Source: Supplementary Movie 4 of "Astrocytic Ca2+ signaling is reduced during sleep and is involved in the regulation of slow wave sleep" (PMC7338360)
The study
The authors use two-photon microscopy through a cranial window to film calcium signals in astrocytes and neurons of head-fixed mice, awake and in natural sleep, while recording brain rhythms (ECoG), muscle activity (EMG) and behaviour.

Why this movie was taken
It is the representative sleep trial from a wild-type mouse, not anaesthetised; a companion movie shows wakefulness. Imaging is in layer II/III of the barrel cortex. Top left: infrared camera view of the mouse on its running wheel under the objective, with a label naming the current sleep-wake state (such as NREM, non-rapid eye movement sleep, or Awakening) and a clock. Bottom left: GFAP-GCaMP6f, a calcium sensor in astrocytes (green). Bottom right: SYN-jRGECO1a, a calcium sensor in neurons (magenta). Top right: merge. Both sensors brighten when calcium rises. Images were acquired at 30 Hz; the clock runs from 00:00:00 to 03:38:47, probably minutes:seconds:hundredths (format not stated). Scale bar 100 µm.

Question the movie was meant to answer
What do astrocytic and neuronal calcium signals look like during natural sleep, and do they differ between sleep-wake states or around changes of state?

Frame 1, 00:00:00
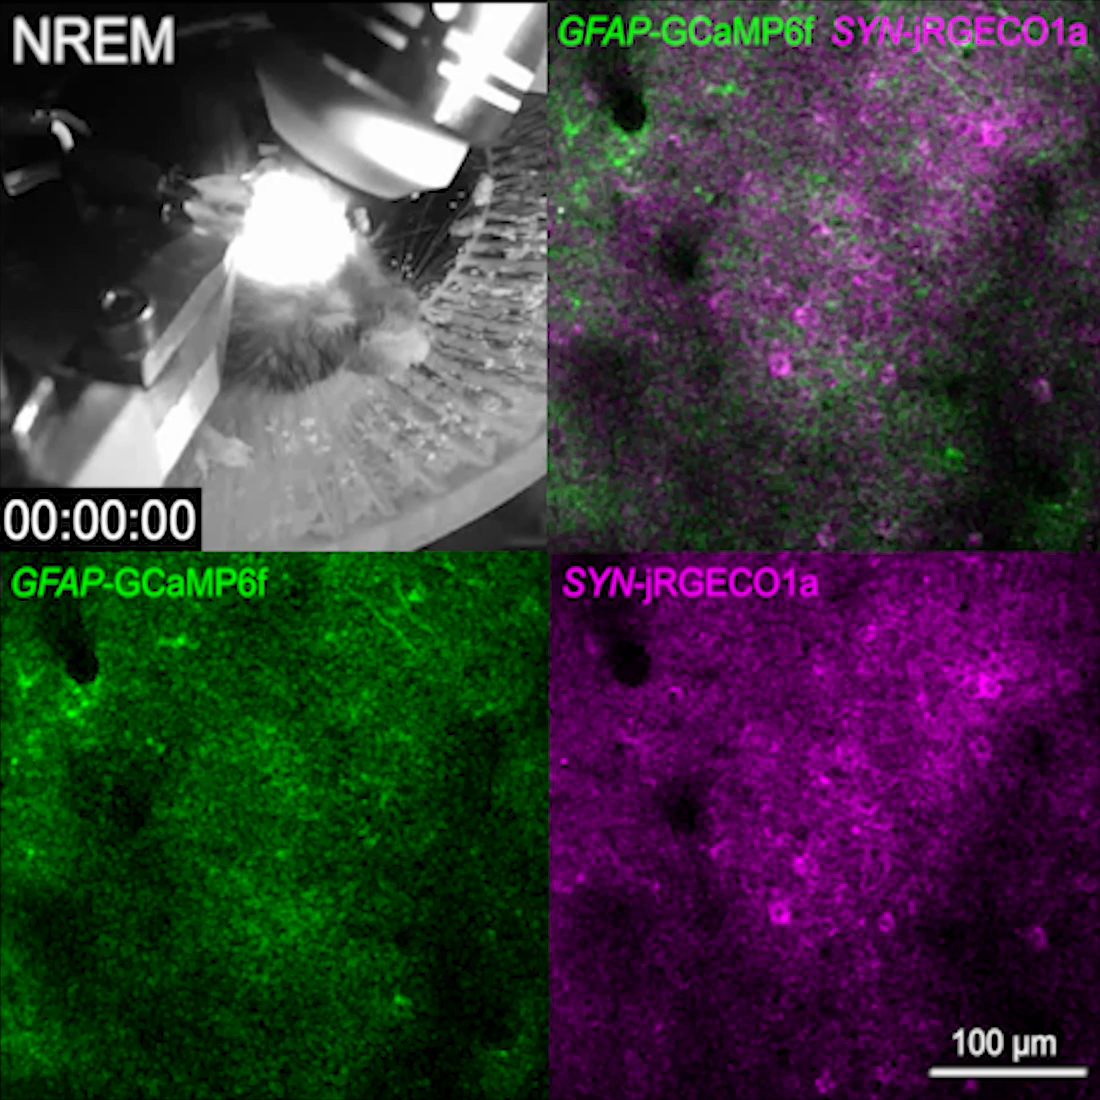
The mouse is in NREM sleep by the label, hunched on its wheel, and its barrel cortex, which processes whisker touch, is in a quiet astrocytic state. Astrocytes fill layer II/III with fine processes that contact synapses and wrap vessels. GCaMP6f shows them as a dim, fairly even mesh, with a few brighter processes and a patch beside the dark, unlabelled lumen of a vessel, probably endfeet. No astrocyte stands out as a brightly filled cell body with its arbor, so there is no sign of a widespread calcium surge, though one frame cannot exclude small, brief events.

Among them, neurons appear in the jRGECO1a channel as small rings, because the sensor fills the cytoplasm and is largely kept out of the nucleus, set in a haze of dendrites and axons. Some are brighter, from recent firing or simply more sensor.

The two cell types raise calcium differently. Spikes open voltage-gated channels in neurons, whereas astrocytes release much of theirs from the endoplasmic reticulum through IP3 receptors, over seconds. In other work, noradrenaline from the locus coeruleus is a strong trigger, and its release falls in NREM and rises on arousal. The movie therefore tests whether astrocytes stay quiet during sleep and respond when the mouse wakes, and how neurons compare.

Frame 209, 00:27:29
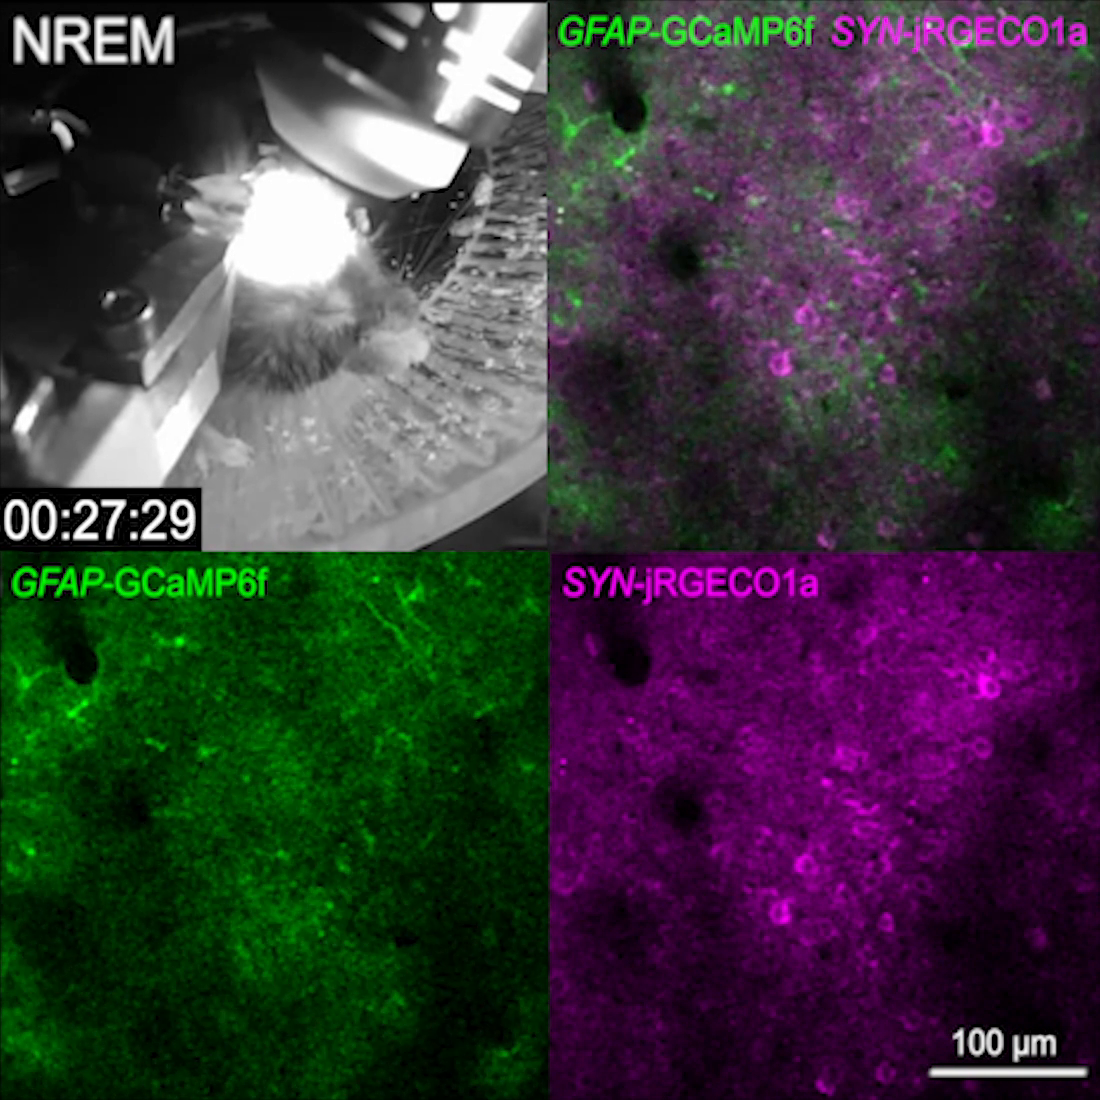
Astrocytes stay quiet through about 27 seconds of continuous NREM sleep, with the mouse motionless on its wheel. The endfoot-like patch beside the vessel and the long thin processes are bright throughout. Their signal therefore probably reflects resting calcium and dense sensor in thick processes more than ongoing release; their sharper outline now is mostly reduced image noise.

Quiet does not mean silent. Small parts of processes take on calcium by themselves: one segment near the second vessel-like dark area brightens to over twice its resting signal from about 00:08 to 00:13, and neighbouring segments 10 to 20 µm long deep in the mesh do so for about 3 seconds from about 00:10. These are microdomain transients, in which a process takes up or releases calcium locally, and they last too long to be frame noise. None spreads to a cell body or to neighbouring astrocytes, which fits low noradrenergic drive, though that is not measured here.

Neurons keep the same ring-shaped somata, and their mean signal fluctuates by several per cent over seconds, including one field-wide flicker of about 12% near 00:18, without a sustained rise. In other work, NREM neurons alternate between active and silent states about once a second, which this sensor would largely blur.

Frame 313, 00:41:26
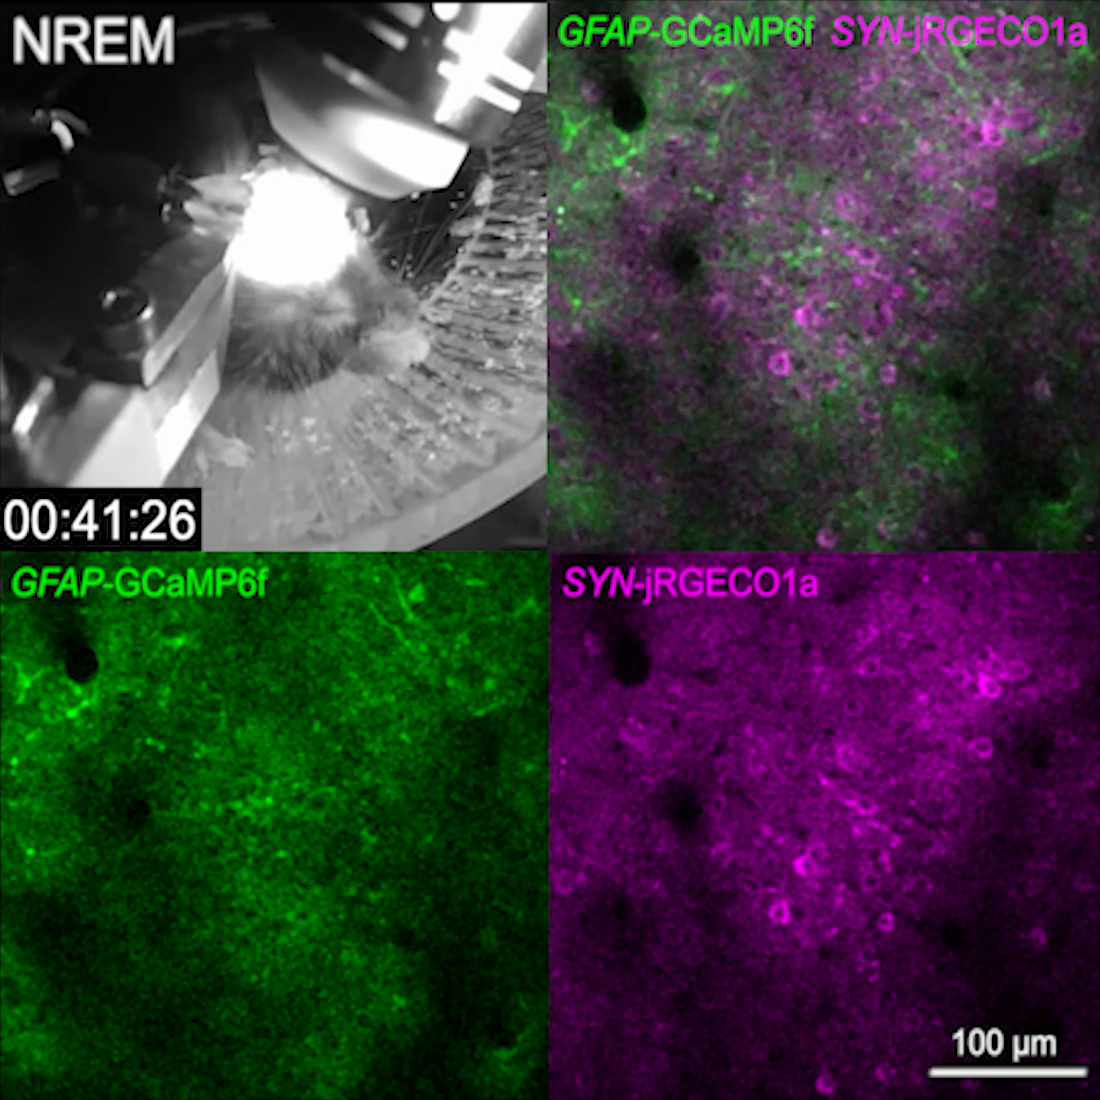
A stretch of astrocyte process takes on calcium for about five seconds while the mouse stays motionless in NREM sleep. One swelling lights up at about 00:28:40, and a second, roughly 28 µm away on the same stretch, follows about half a second later. Both reach about twice their resting signal near 00:29:53, then fade, and they are gone by about 00:33:30. The delay fits calcium spreading along one branch. Sleeping astrocytes do signal, then, but locally; this may be IP3-driven release or calcium entry, and the frames cannot say which. No surrounding arbor or neighbouring astrocyte follows.

From about 00:40:13 several separate patches of fine mesh brighten together, one roughly 35 µm across beside the second vessel-like area, others near the first vessel and at the field's far edge. By 00:41:26 the mean astrocytic signal of the whole field is up by about a tenth, so more than one astrocyte takes part. Neuronal rings and vessel outlines keep their shape and position, which favours a real calcium rise over tissue movement. It could be a weak shared drive, possibly a brief noradrenergic fluctuation.

Neurons show no matching population-wide rise, and the label still reads NREM.

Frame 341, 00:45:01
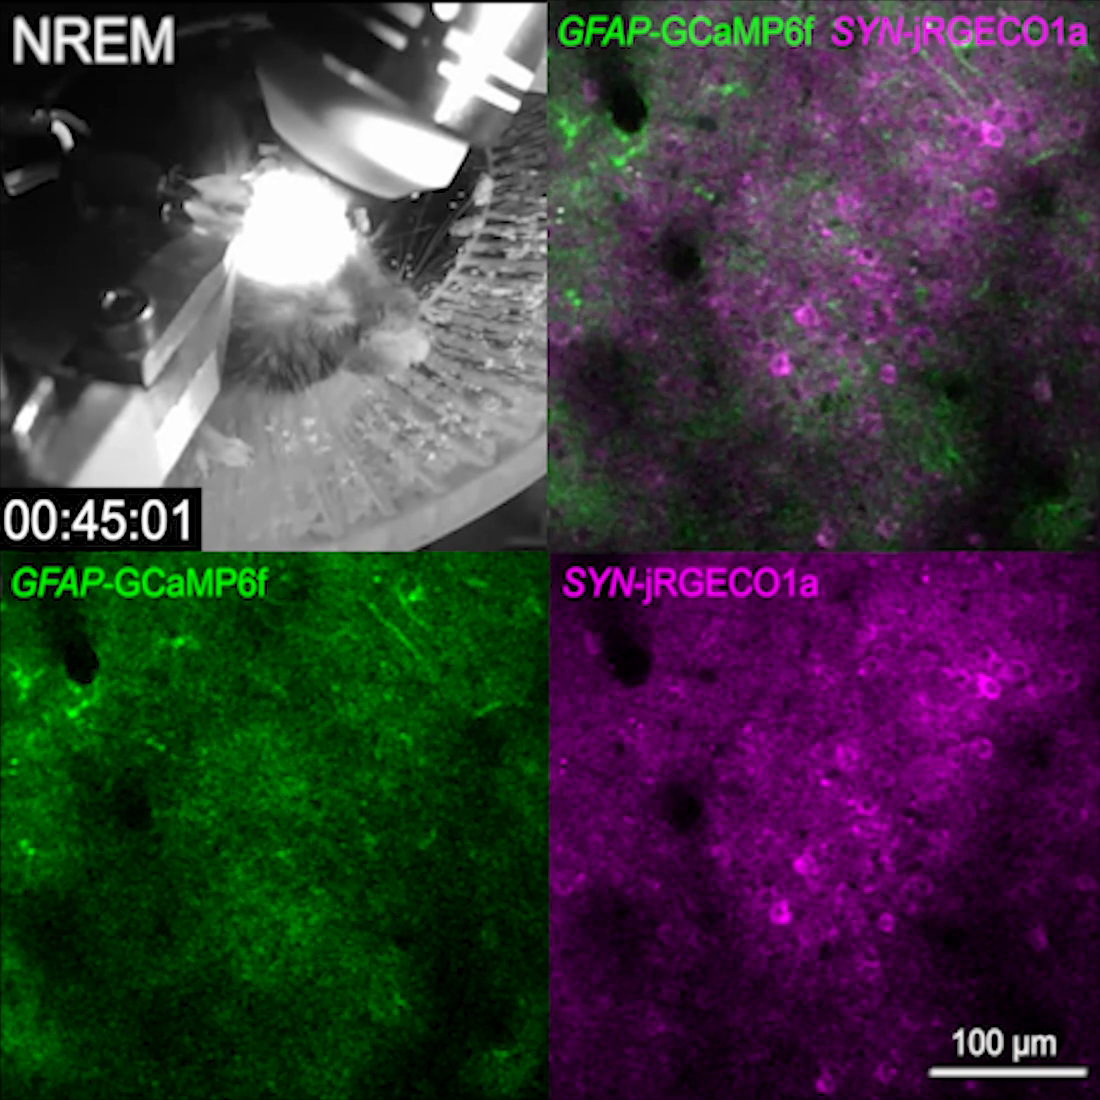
Astrocytes return to their quiet NREM pattern after a brief, weak rise shared across the field. The mean signal peaks at about 00:41:50, roughly 12% above its level a few seconds earlier, then falls back and is close to baseline by about 00:43:45, so the whole episode lasts three to four seconds. The patch beside the second vessel-like area fades along with those near the first vessel and at the field edge. Neuronal rings and vessel outlines hold still to within half a micrometre, so tissue movement is an unlikely cause, although a small shift in depth cannot be excluded.

The rise leaves the label at NREM and the mouse still, so a small coordinated astrocytic response need not wake the animal. A short burst of noradrenaline during NREM could drive it, but this is not measured.

Afterwards the endfoot-like processes hold steady, which supports stable resting calcium. No soma or whole arbor fills, and neurons show no population-wide rise. Nothing yet signals an approaching arousal.

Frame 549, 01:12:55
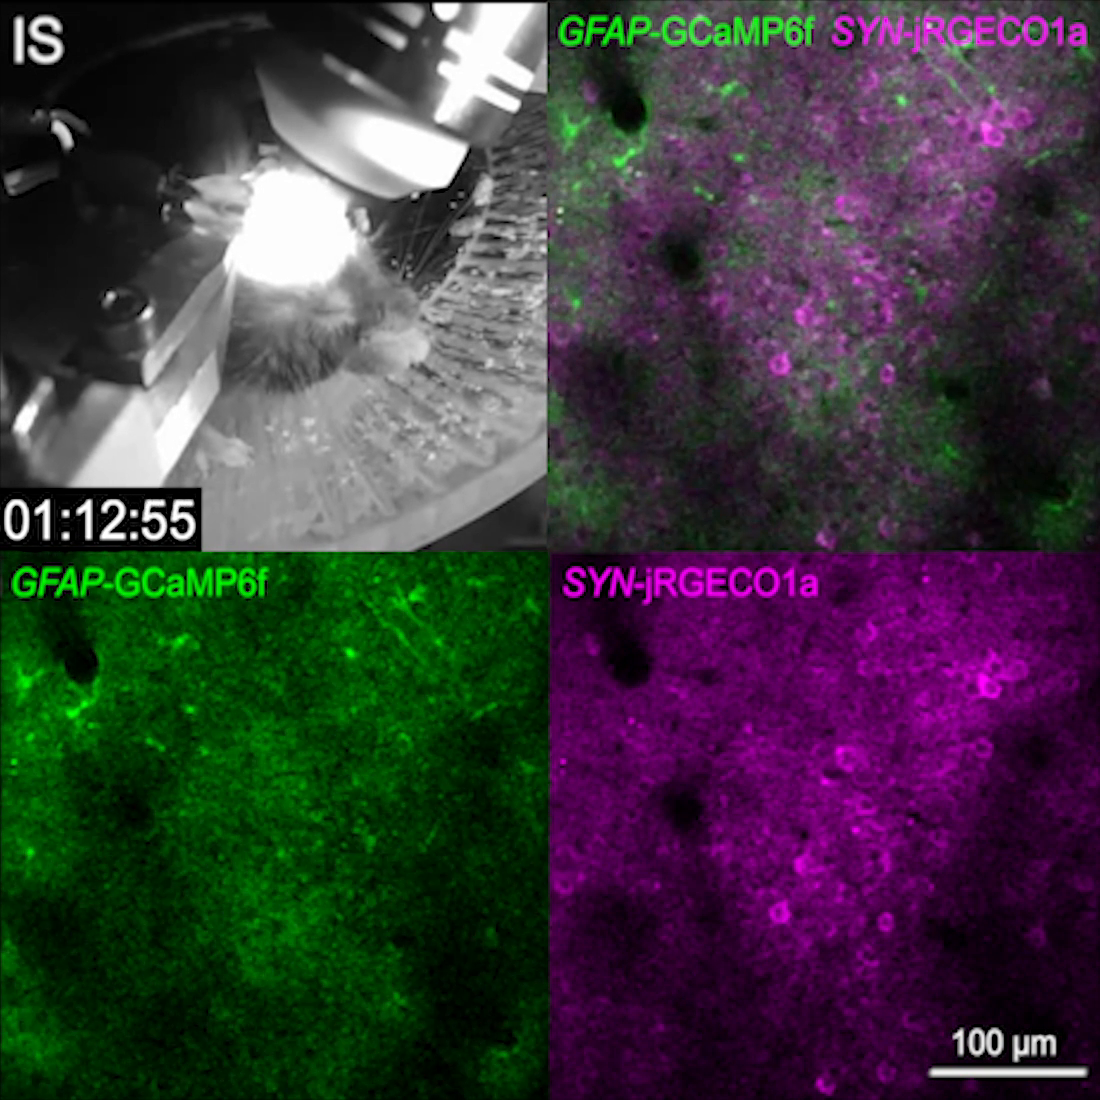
The mouse leaves NREM and enters a state labelled IS, probably intermediate sleep, without a widespread calcium rise in its astrocytes. In other rodent work this brief phase mixes spindles with theta rhythm, usually before REM but sometimes before waking. The label changes at about 01:00 while the mouse stays motionless.

About five seconds into IS, three astrocyte microdomains take on calcium within roughly a second of each other, at about 01:05 to 01:06. Two lie beside the long processes and one in the mesh between them and the first vessel, some 50 to 110 µm apart, probably in different astrocytes. Each spot is about 10 µm across, rises to about twice its resting signal and remains raised at 01:12:55, although one of the pair has begun to weaken. Such persistence calls for sustained or repeated local release or entry. The shared start may reflect a common drive at the change of state, but one coincidence cannot establish that.

No soma or whole arbor fills, and the endfoot-like patch holds steady. Individual neurons vary in brightness without a lasting population-wide rise, so the change in brain rhythms has not visibly reorganised calcium in either cell population.

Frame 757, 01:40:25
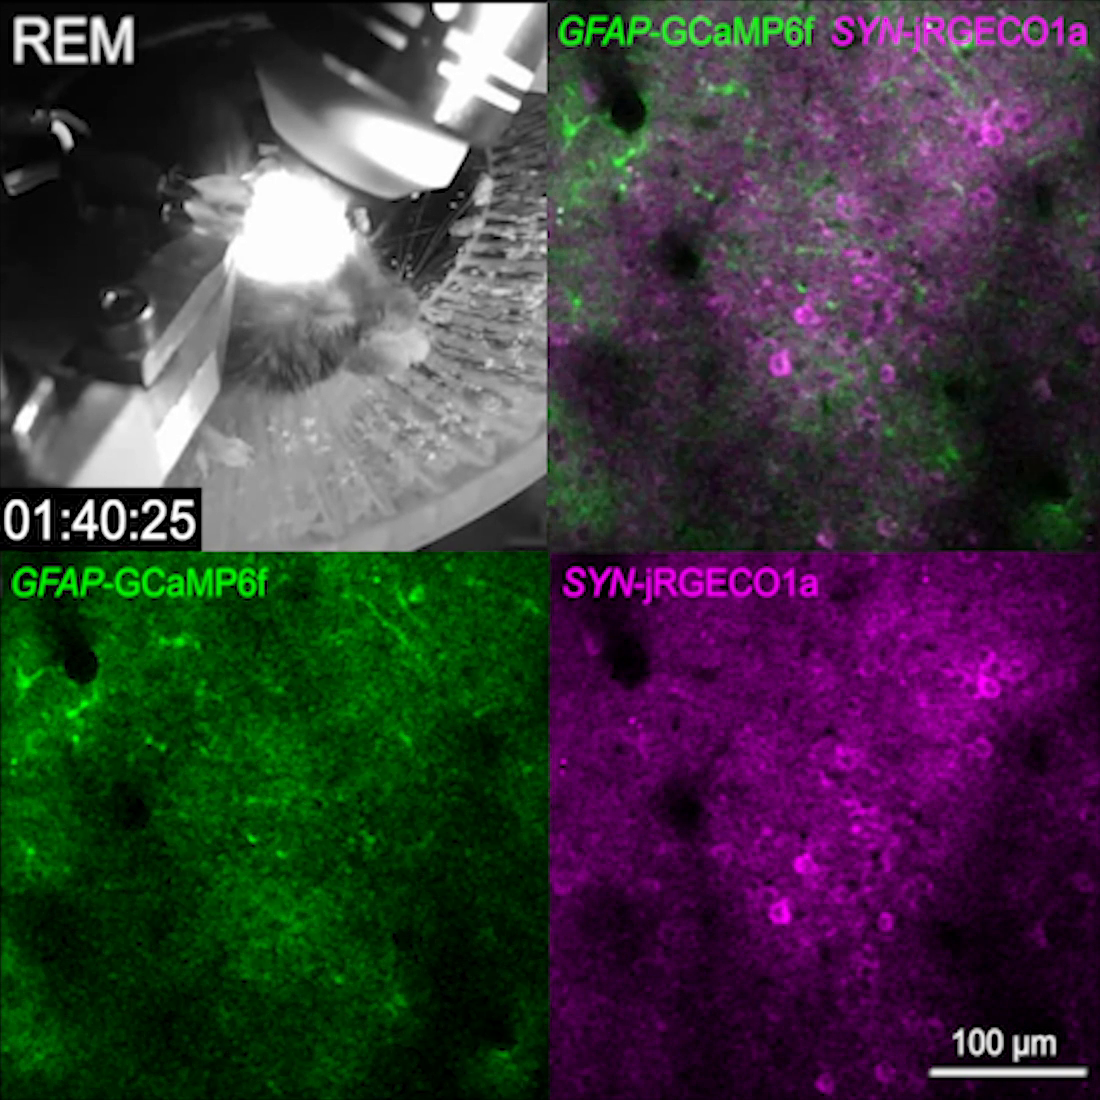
The mouse moves from IS into REM sleep between 01:40:01 and 01:40:25, so IS has here acted as the bridge to REM. Its astrocytes cross this boundary without a widespread calcium rise: the mesh stays dim and even, and no soma or arbor fills.

The three microdomains that began together end separately. Two fade by about 01:20, and the brighter spot beside the long processes stays at about twice its resting level until about 01:29:30, some 24 seconds in all, before falling within about two seconds, well before REM is labelled. Independent endings suggest each process segment controls its own release and clearance. The endfoot-like patch on the first vessel has its own event: it climbs from about 01:23, stands about 60% above rest near 01:27 and settles by about 01:31. Nearby processes and neuronal rings do not change with it, so this is a local endfoot calcium rise.

In other work, locus coeruleus neurons nearly stop firing in REM while cortical acetylcholine is high. Low noradrenaline would fit these quiet astrocytes, but neither transmitter is measured here. Individual neurons brighten or dim independently, without a population-wide change. One frame of REM cannot define its typical activity.

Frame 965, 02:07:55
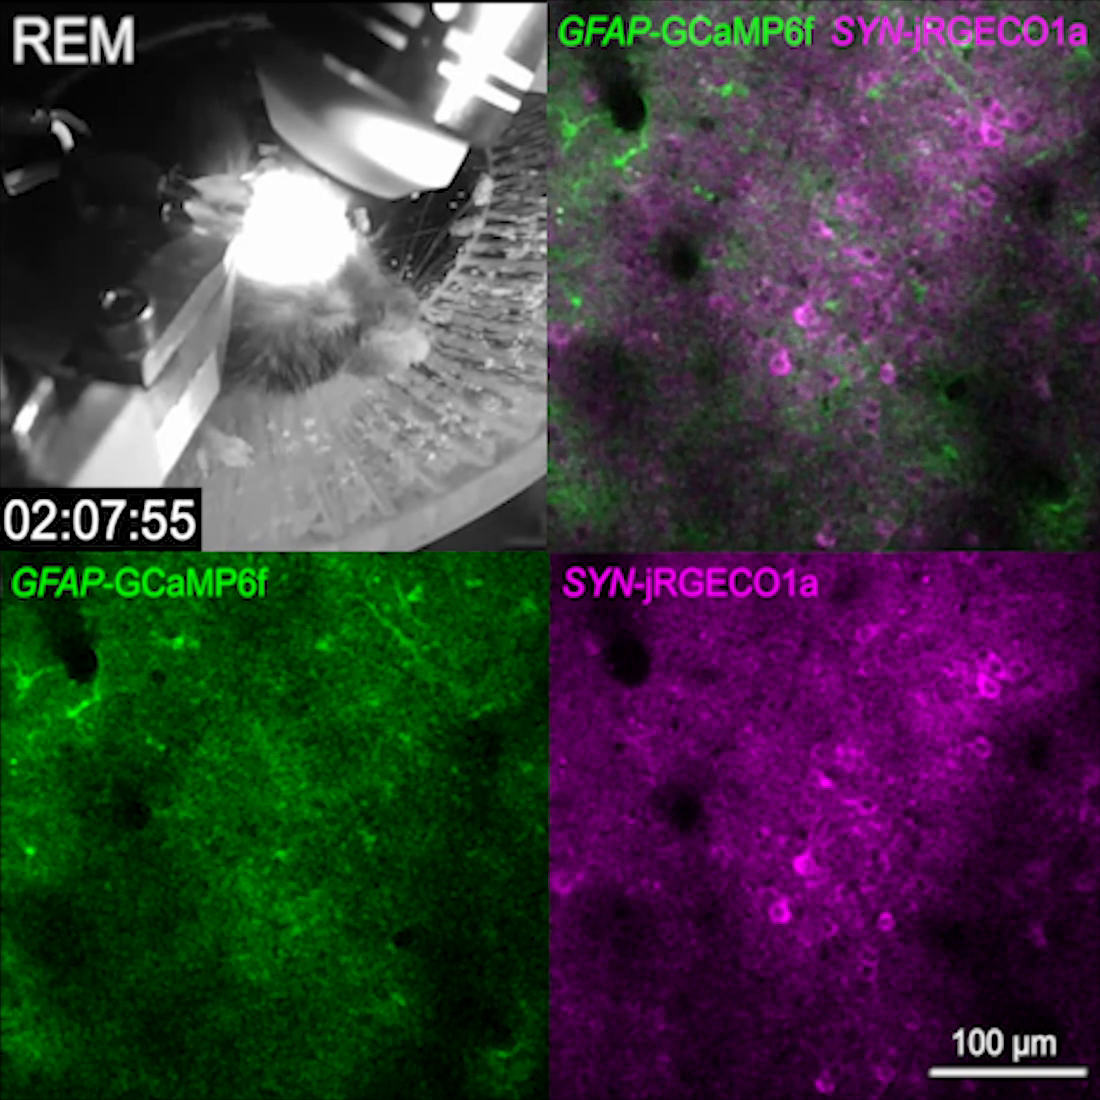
The mouse stays in REM sleep for a further 27 seconds or so, and its astrocytes signal only in small parts of processes. A segment about 15 µm long deep in the mesh brightens gradually from about 01:55, reaches nearly three times its resting level near 01:57:30 and is gone by about 02:00:30, while the endfoot-like patch brightens slightly for two or three seconds. At about 02:01 two further segments flare almost together, some 80 µm apart: a spot between the two vessels, and a curved strip about 20 µm long against the second vessel, probably part of an endfoot. Both last 3 to 4 seconds. No soma or arbor follows, so microdomain signalling is not switched off in REM. Local IP3-driven release or calcium entry could produce it.

The whiskers twitch from about 02:03:30, as expected in REM, when brief muscle twitches break through atonia. No field-wide astrocytic response follows, so small twitches alone do not recruit one.

Neurons continue to vary individually, some by tens of per cent for a few seconds. The jRGECO1a haze is also a little brighter by 02:07:55, within its usual range of fluctuation.

This longer stretch supports the earlier reading: an activated REM cortex need not recruit widespread astrocytic calcium, consistent with low noradrenaline, which remains unmeasured.

